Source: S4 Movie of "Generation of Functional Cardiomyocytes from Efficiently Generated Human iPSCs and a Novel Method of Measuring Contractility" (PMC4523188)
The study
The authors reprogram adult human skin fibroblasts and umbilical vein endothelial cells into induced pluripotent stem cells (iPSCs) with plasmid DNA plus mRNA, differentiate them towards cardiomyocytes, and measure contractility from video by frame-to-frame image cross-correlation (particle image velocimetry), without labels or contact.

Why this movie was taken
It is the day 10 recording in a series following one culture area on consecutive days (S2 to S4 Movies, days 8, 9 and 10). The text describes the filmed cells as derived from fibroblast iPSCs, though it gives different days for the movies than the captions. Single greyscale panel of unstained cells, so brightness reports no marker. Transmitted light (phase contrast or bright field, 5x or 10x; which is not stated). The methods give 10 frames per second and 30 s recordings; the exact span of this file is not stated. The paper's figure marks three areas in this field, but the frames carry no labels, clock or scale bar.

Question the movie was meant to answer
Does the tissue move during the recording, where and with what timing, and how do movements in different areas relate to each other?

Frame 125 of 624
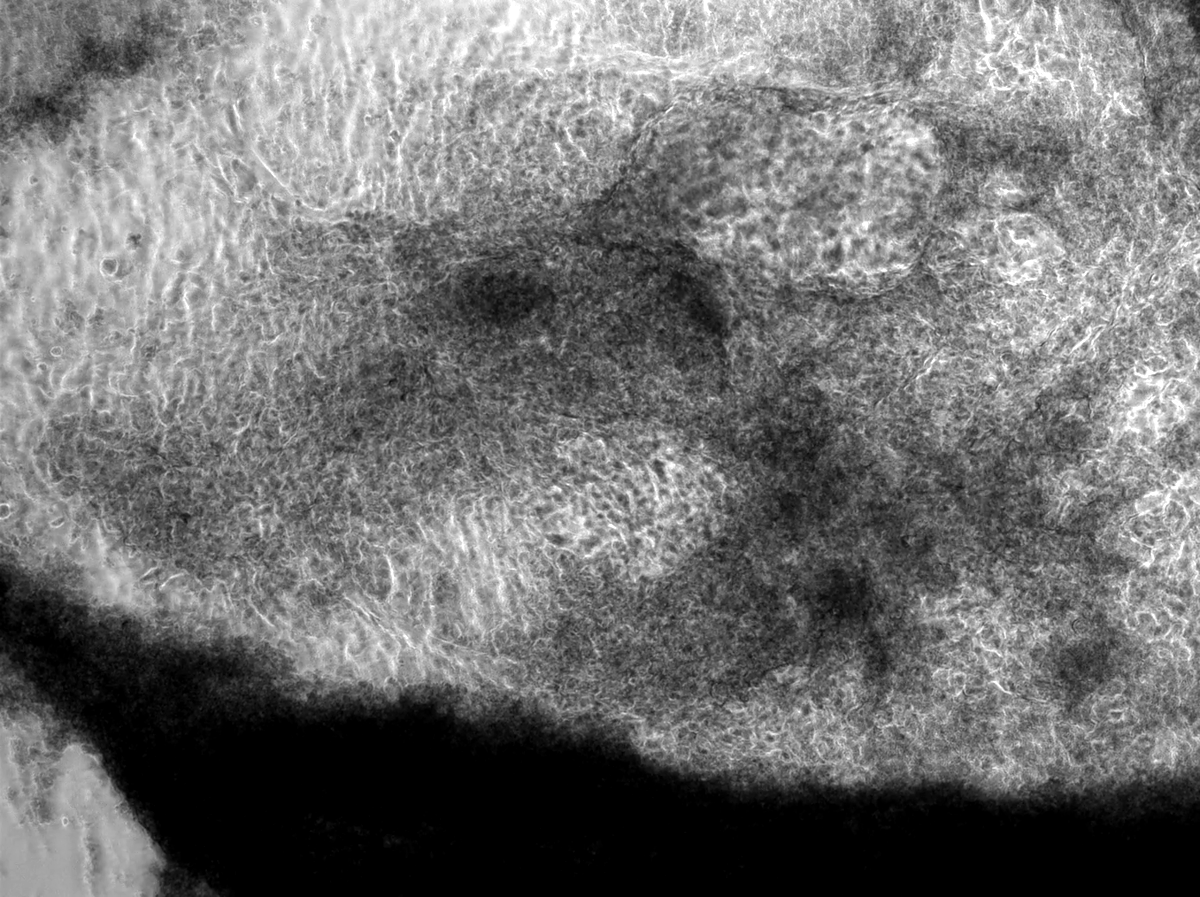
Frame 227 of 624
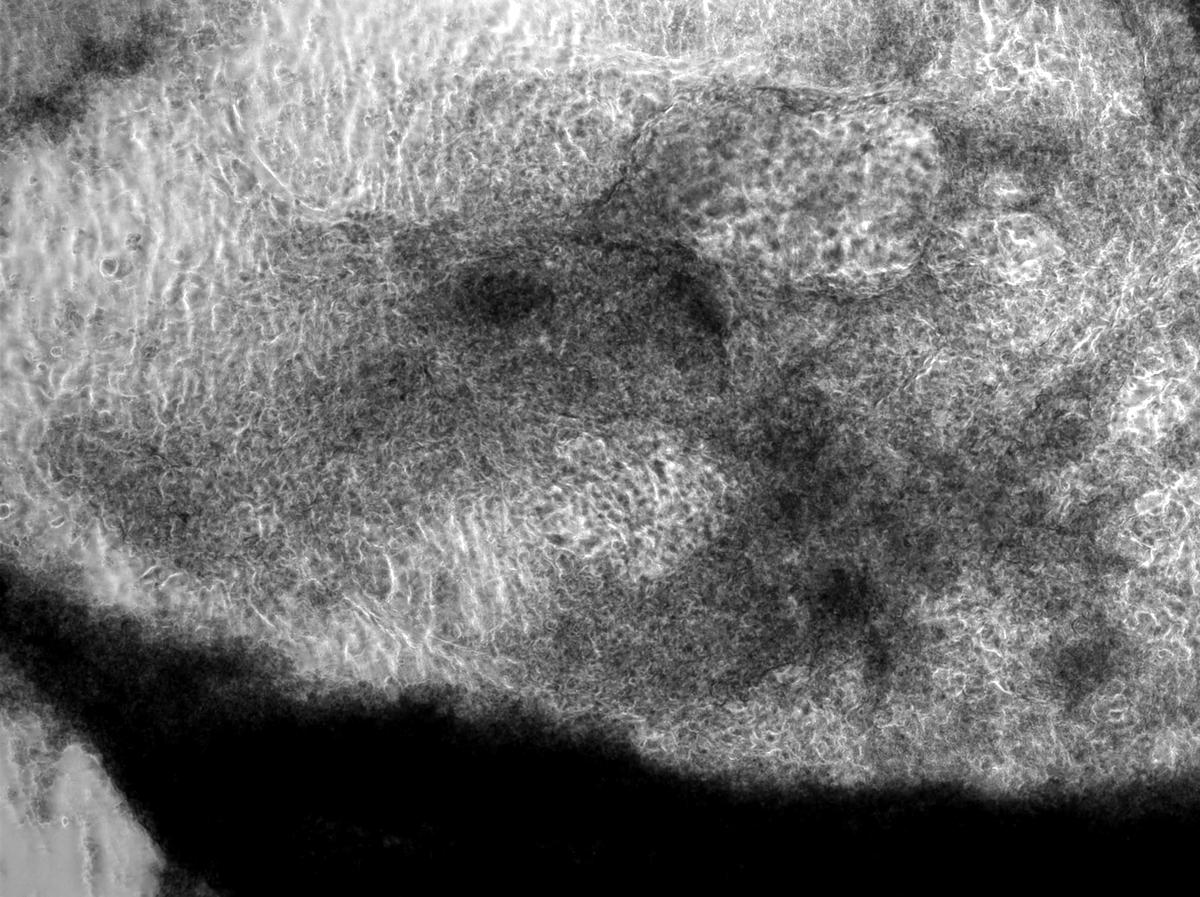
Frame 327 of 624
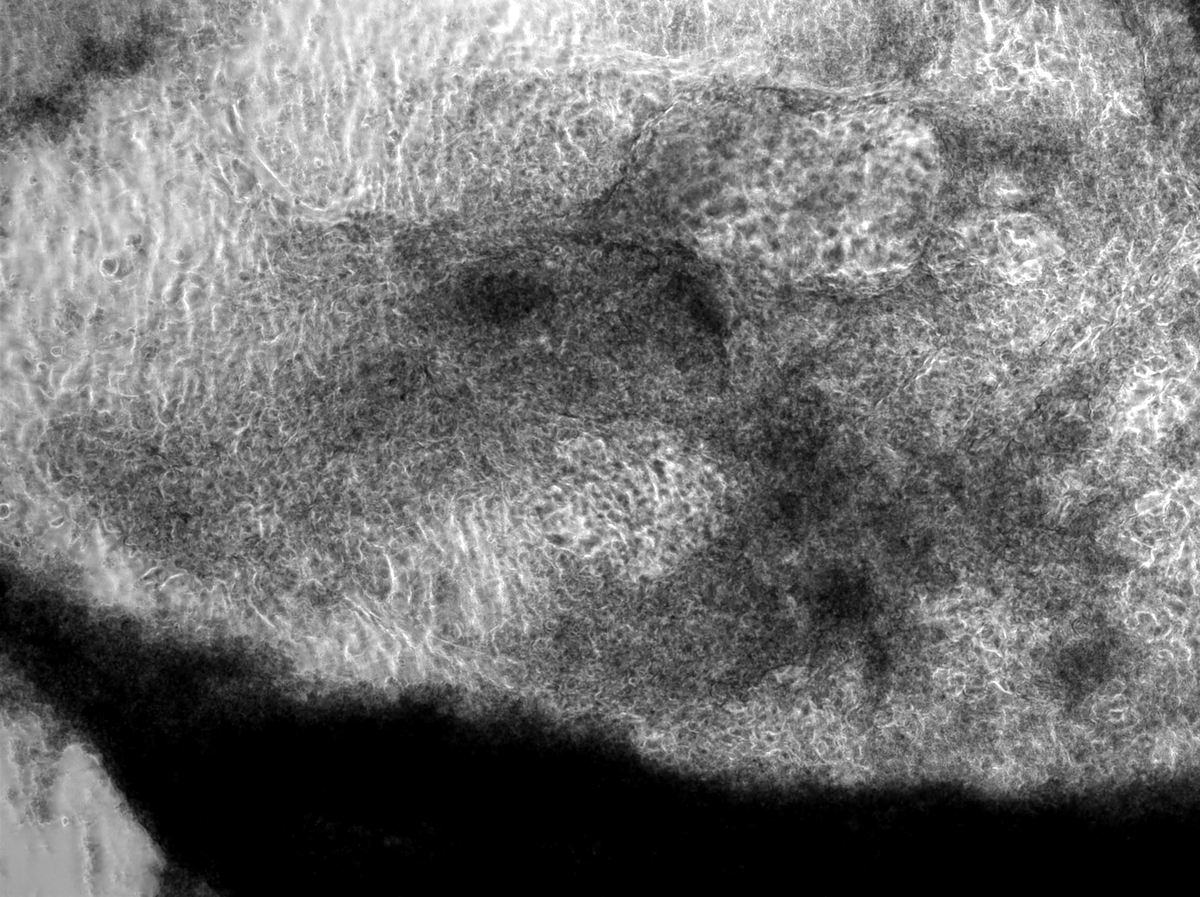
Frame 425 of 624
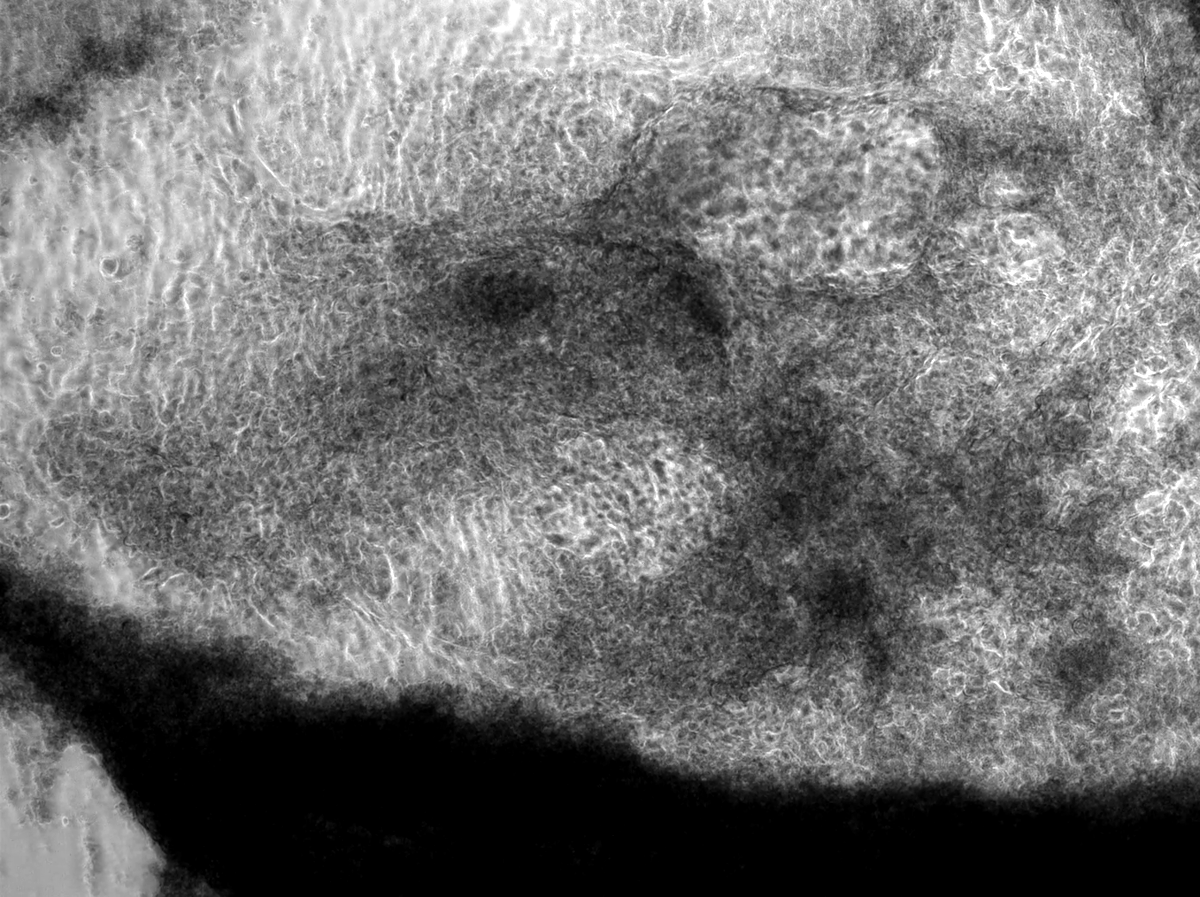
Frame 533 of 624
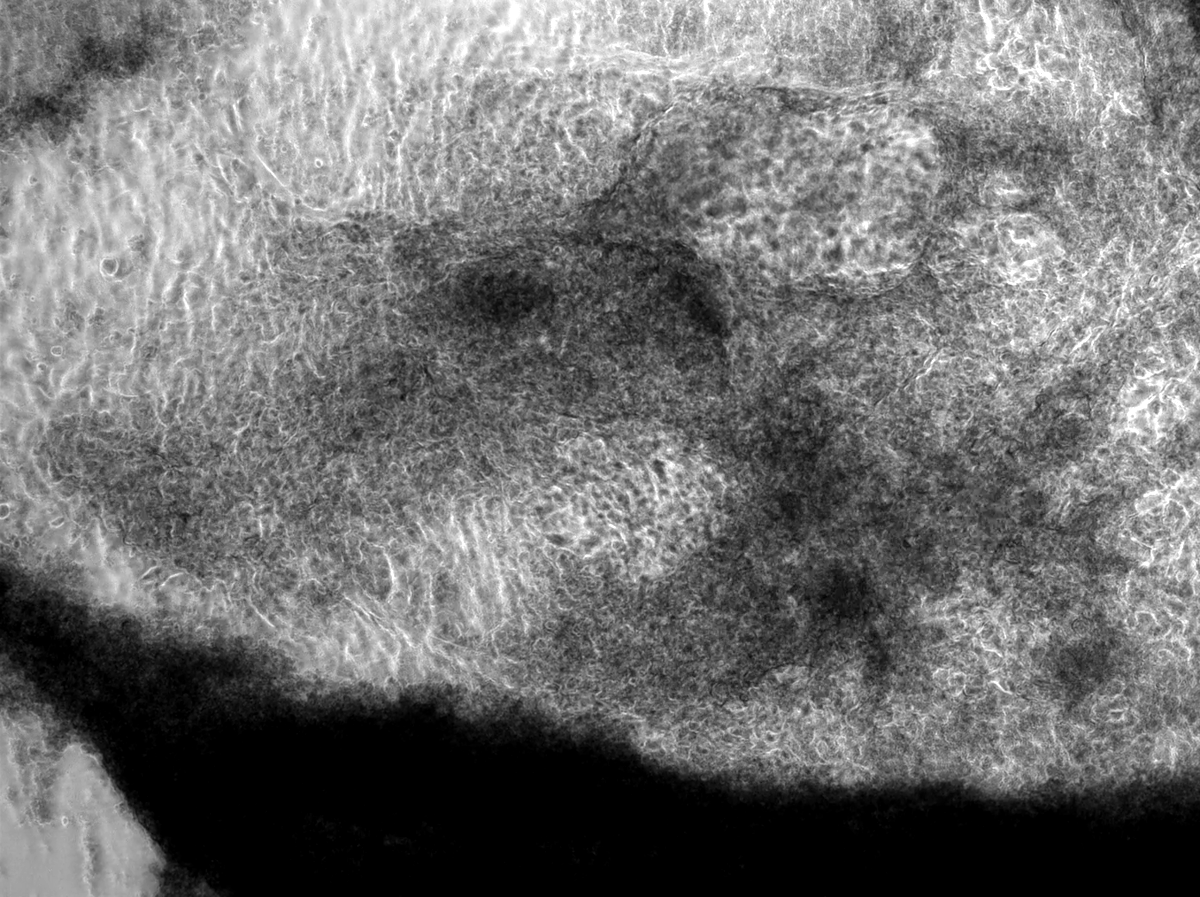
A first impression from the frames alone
The leading area switches to the margin for about three beats, then back. The lower island usually moves first. At frame 315 the margin patch and the region between the islands pull while the lower-island sheet is almost at rest. In the next two beats the margin is still ahead or level, and by about frame 359 the lower island leads again. Each area still beats once per cycle, so the link seems to carry activation both ways. This suggests competing pacemaker sites joined by a weak link, at an early stage of differentiation. Stretch from one area triggering the other remains possible.

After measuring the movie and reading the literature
One heart-cell patch briefly beats out of turn
In a dish of young human heart cells, the area that normally moves second moved first for two or three of 45 beats while the usual leader kept close to its own rhythm, which fits two separate beat-starting sites better than a hand-over of control, although this rests on a single episode.

Motion alone cannot show where excitation starts, and no voltage mapping, pacing or blebbistatin data exist here. The cause is therefore inferred, from one episode.

On day 10 every area beats once per cycle, 45 times. The sheet beside the lower island normally shortens first, and the middle sheet, left margin patch and upper island follow about 0.03-0.1 s later.

The reader's exception is real. At frame 315 the middle sheet is fully shortened and the left patch about half, while the lower sheet is still at rest. This is local shortening, not towing. The middle sheet leads by 0.16 s, then 0.05-0.10 s, then is level or slightly ahead, and is behind again on the fourth beat. It lags in all 42 other beats. The margin patch is not a special origin; the whole left/upper network moves early together.

Does this mean control passed to the upper network? The intervals suggest not. The cycle before the first reversed beat is the shortest of 44 in three upper regions, but the lower island's is ordinary, rank 17 of 44. The lead also shrinks beat by beat rather than holding a fixed delay. The simplest reading is that the upper network fired early by itself, the lower area fired on time, and the lower area then recaptured it. Against this, the far-right area was slightly early (rank 4 of 44), and its timing does not favour its own rhythm over a constant delay.

The two earlier days give a mixed background. On day 8, 7 of 31 middle beats have no lower beat nearby, and in one run the lower area keeps 1.8 s while the upper network drifts past it, so independent foci exist. Yet four later lower beats follow the middle at a fixed 0.4 s despite uneven intervals, so the upper can drive the lower. On day 9, 21 of 23 lower beats are followed by the middle within 0.2 s, while five middle-first beats take 0.35-0.99 s to be followed. Transmission looks direction-dependent, not one-way; on day 8 the fast direction is not above chance.

The reader's claims of competing sites and a weak link are thus supported in part; two-way transmission is supported on day 8 but not shown in this episode. S1, another field, showed no switching.

The paper plots the day 8-9 asynchrony and calls day 10 synchronous; it does not show this lead. Shifting origins are known in rodent cultures. What remains is a clean human example, worth pacing each area in turn.

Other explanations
True reversal, upper network drives the lower area (reader's view, 0.25). For: one-to-one beats, lower follows within 0.16 s, four day 8 beats with fixed 0.4 s upper-to-lower delay, far-right area slightly early. Against: shrinking lag, lower island not advanced, and the 0.16 s lead is shorter than the 0.35-0.99 s delays of day 9.
One hidden or out-of-field focus with a changing exit route (0.09). For: tissue runs beyond the right edge, no voltage data. Against: does not by itself make only the upper area early; areas beat separately on day 8.
Stretch from one area triggering the other (0.05 as main cause). For: tissue is visibly towed before it shortens; could contribute to coupling, not excluded. Against: 7 of 31 day 8 middle contractions have no lower beat nearby.
Artefact of drift, focus or sampling (0.01). Against: no duplicates; same sampling gives lower-first in 42 of 42 other beats; strain at frame 315 is direct.

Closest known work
Nearest: PMC9541716 (opened). Murine cardiomyocyte cultures on electrode arrays: origin switches often and unpredictably; larger switches go with longer intervals; blebbistatin reduces the complexity. Same: leader switches explained by changes in intrinsic rate. Differs: mouse, electrical. Here the switch comes with a shortened interval of the upper network.
PMC4452796 (opened): neonatal rat monolayers; 1.3 activation sites on glass, 2.8 on PDMS, alternating within 30 s. Same phenomenon, other cells.
PMC7511828 (opened): hiPSC cardiomyocyte sheets; contraction starts at several sites and need not follow electrical order. A direct caution for any origin read from motion.
PMC12900431 (abstract only): phase resetting of hiPSC cardiomyocyte spheroids plus a conduction delay explains complex arrhythmias. PMC5684290 (abstract only): model in which the steadier cell sets the rhythm.
Left as new: only the particular case, a brief out-of-turn episode in a human iPSC culture described as synchronous, with its day 8-9 history.

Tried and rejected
A one-way link was my first reading; rejected after a check found four day 8 lower beats locked at 0.39-0.43 s behind the middle. A first waveform fit failed and was rewritten. Lower island alone as reference adds shared jitter, so far right was added, though the two differ on whether the lower side was slightly early. The lower sheet's displacement changes sign within a beat, so local strain was used there. Simple 25% crossing times are too coarse for day 10 and were used for days 8-9 only. The S1 detector caught noise frames, which were ignored.

